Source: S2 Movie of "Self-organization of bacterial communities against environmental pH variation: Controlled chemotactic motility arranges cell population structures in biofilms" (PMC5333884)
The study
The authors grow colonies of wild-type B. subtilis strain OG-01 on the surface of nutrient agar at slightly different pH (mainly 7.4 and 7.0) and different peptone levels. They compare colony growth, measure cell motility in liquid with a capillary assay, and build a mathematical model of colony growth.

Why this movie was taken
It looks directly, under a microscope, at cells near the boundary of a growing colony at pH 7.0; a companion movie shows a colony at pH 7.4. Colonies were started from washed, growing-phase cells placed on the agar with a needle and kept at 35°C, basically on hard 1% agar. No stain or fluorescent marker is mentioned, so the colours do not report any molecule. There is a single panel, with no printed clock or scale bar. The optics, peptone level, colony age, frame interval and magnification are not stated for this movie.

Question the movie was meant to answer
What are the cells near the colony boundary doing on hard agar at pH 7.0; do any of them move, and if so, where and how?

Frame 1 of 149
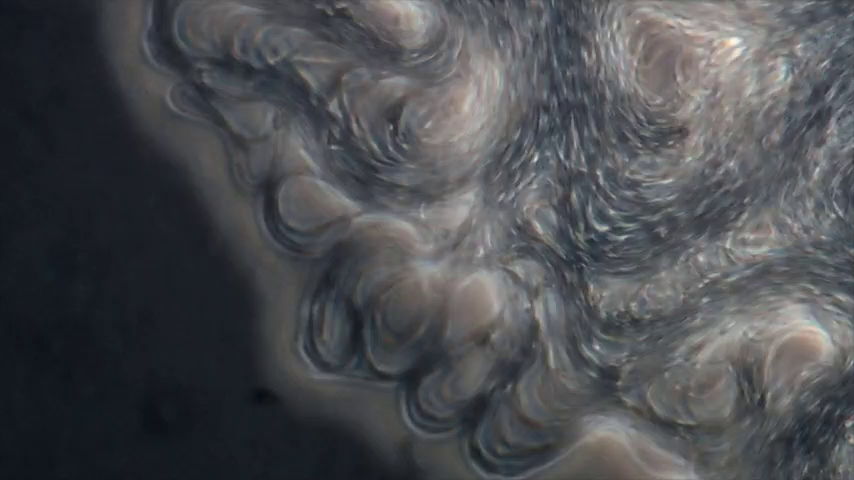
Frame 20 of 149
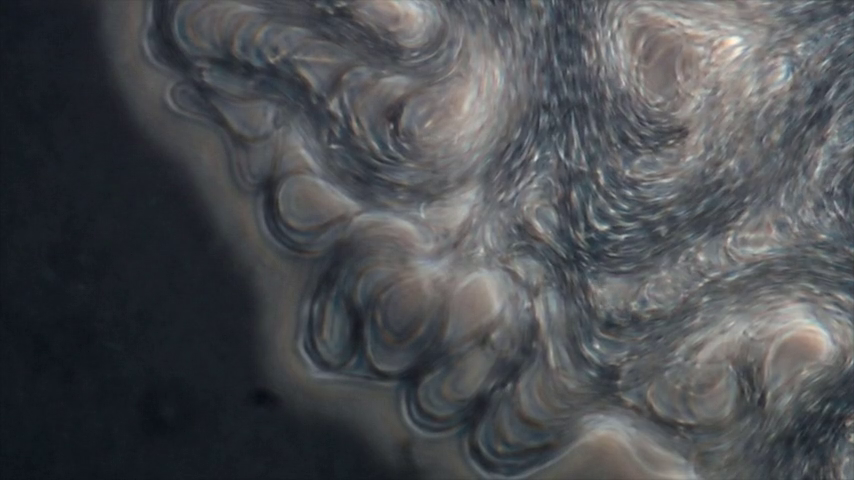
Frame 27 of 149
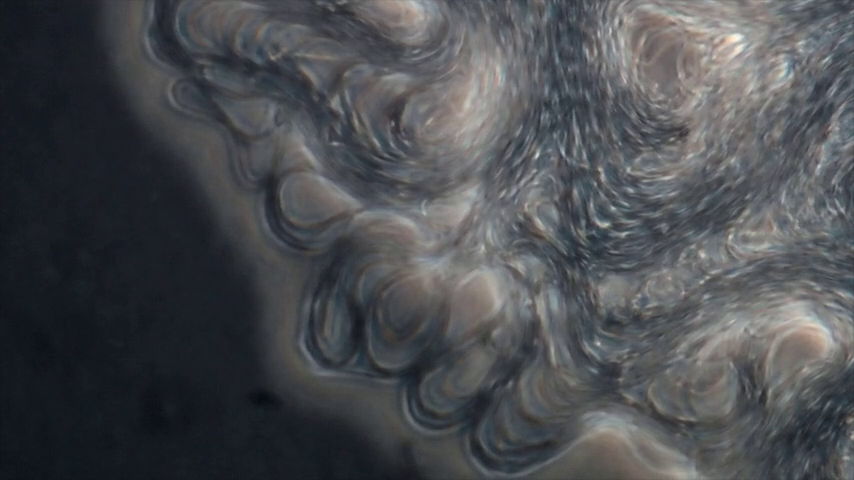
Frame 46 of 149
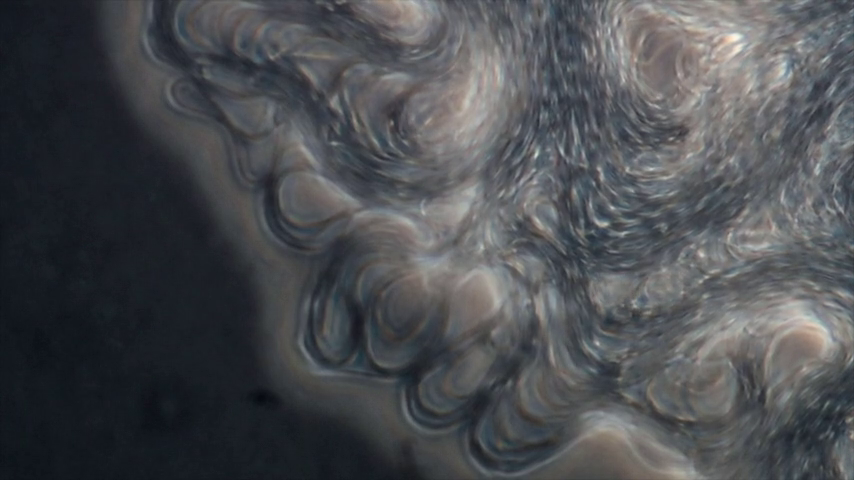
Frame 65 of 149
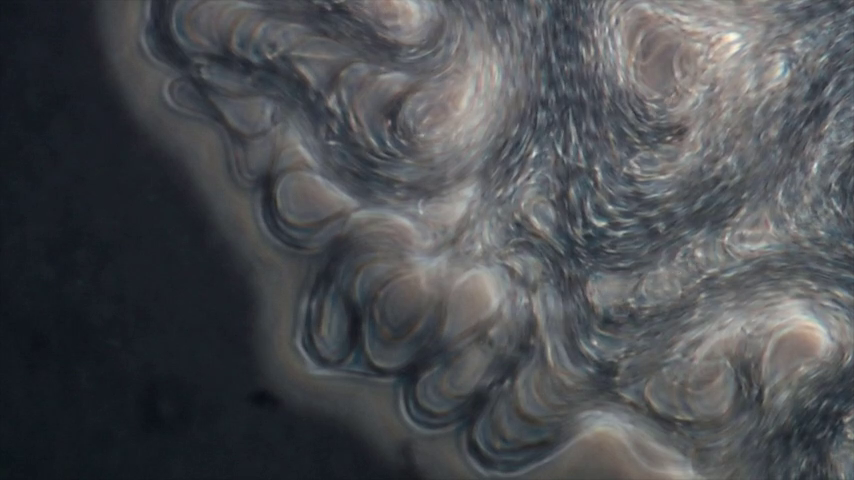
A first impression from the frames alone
Small, long-lived pockets of moving cells enclosed in an otherwise held colony on hard agar. Seen: rod-sized features shift, turn, appear and vanish in the same few sites throughout, while adjacent streaks keep their places. The pockets neither merge nor spread nor break out. Known: 1% agar normally leaves too little surface water for swarming, and B. subtilis colonies elsewhere contain motile cells in channels near the expanding edge. Inference: hard agar here may confine motility without abolishing it, leaving an interior reserve of motile cells that could redistribute within the colony (for example along pH or nutrient gradients) with no visible effect on the edge. It is unknown whether the pockets are wet gaps, patches of flagellated cells, or both.

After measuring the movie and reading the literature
Pockets of moving cells in a still colony
In a bacterial colony on hard agar most cells stay locked in place while small enclosed pockets keep changing, which is real and is what the paper already says: most boundary cells do not move and a minority swim around in a local area.

What cannot be tested comes first: there is no mutant, tracer, scale or clock, so flagellar motion and liquid-filled gaps remain inferences.

The colony near its edge is a mat of cell chains packed into loops and mounds. The question was whether small enclosed pockets of cells keep moving within it, and whether that is news.

The motion is real at most of the sites. The field drifts by about 10 px, and after simple alignment the variance just follows bright texture, so I added smooth local registration and measured how fast local texture stops resembling itself. Most of the colony hardly changes. To avoid circular reasoning, I picked pockets on the first half and tested them on the second, against same-shaped patches of matched brightness and texture: 13 of 17 stayed more active, and 10 of 17 were active in all four quarters. The strip, crown, mound foot and junction all passed. Four failed, and two weak sites near the edge passed only narrowly. Imitating the pockets in a still patch needs about one pixel of random jitter per frame.

"Long-lived" therefore holds for most pockets, not all. Their outlines shift, overlapping by only 0.36 to 0.40 between quarters. One inner site stirs only around frames 16 to 45, as bright specks enter a grey gap and leave. I had thought the pockets varied independently, but 19 of 130 pairs are correlated where 6 or 7 would be by chance, so that claim is dropped. Merging and breakout were not tracked.

The companion colony at pH 7.4 shows the same pattern, with 9 of 13 pockets passing. Pockets are thus not special to pH 7.0.

The best explanation is swimming cells in gaps between jammed, non-motile chains. Passive stirring is not excluded. Nothing here shows a reserve redistributing along gradients; a swimming reserve kept by biofilm formers is itself an established idea. A link to faults in chain alignment appeared in one movie and not in the other.

The paper already reports the finding, citing both movies: most boundary cells do not move and form chains, while a fraction swim around in a local area, contrary to the usual assumption for hard agar, without quantification. All three figures and the full supplement add no cell-level data. The nearest other paper describes motile rings around sessile colonies. What is added here is only a count and a short-term persistence measurement.

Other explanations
1. Drift, focus or registration error: under 5% for the strip, crown and junction; more for weak edge sites. For: real drift, shared fluctuation of still windows (r 0.34-0.76), and 19 of 130 correlated pocket pairs. Against: matched held-out test passed by 13 of 17; jitter needed is large.
2. Brownian or passive stirring of loose non-motile cells or debris: about 15%. For: no clock or tracers; the inner site (655,81), with specks that leave, could be debris. Against: large rearrangement within a few frames; authors call it swimming.
3. Growth or buckling of chains: under 3%. It would be smooth and slow, which local registration removes.
4. Pockets sit at faults in chain alignment: not supported overall. S2: 5 of 13 pockets against 14% of random points at radius 25 px; S1: 0 of 15 against 5%. Stirring itself blurs orientation.

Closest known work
PMC5333884 (opened): the source; same movies, same observation and same contrast with the hard-agar assumption. Left as new: only counts and persistence.
PMC6470179 (opened in passages): nearest other paper. Motile cells within sessile colonies of Proteus mirabilis, E. coli and B. subtilis form motile rings; it says growth-driven sessile colonies normally preserve a motile subpopulation. Differs: continuous rim rings, not scattered interior pockets.
PMC6282208 (opened in passages): commentary on B. subtilis making biofilm while keeping reserve subpopulations able to swim away; so the reader's reserve idea is known in general form.
PMC9273218 (opened in passages): bacilli swimming and opening pores in Staphylococcus aureus biofilm; added swimmers, foreign biofilm.
PMC6533293 and PMC4403855 (search abstracts only): chaining colonies that buckle, and chain bundles with loops at the edge in sliding.

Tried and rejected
Raw and rigidly registered variance: follows texture. Full-frame local registration failed on an array-size error, replaced by a half-resolution version. Alignment faults: inconsistent between movies. Independent switching of sites: first judged from a few hand-named sites, withdrawn after the pairwise test. Distance from edge: in S2 0-0.1% active within 100 px of the textured edge and up to 5% at 150-200 px, but S1 has 8% within 30 px, so no general rule. Speeds: no scale or frame interval.

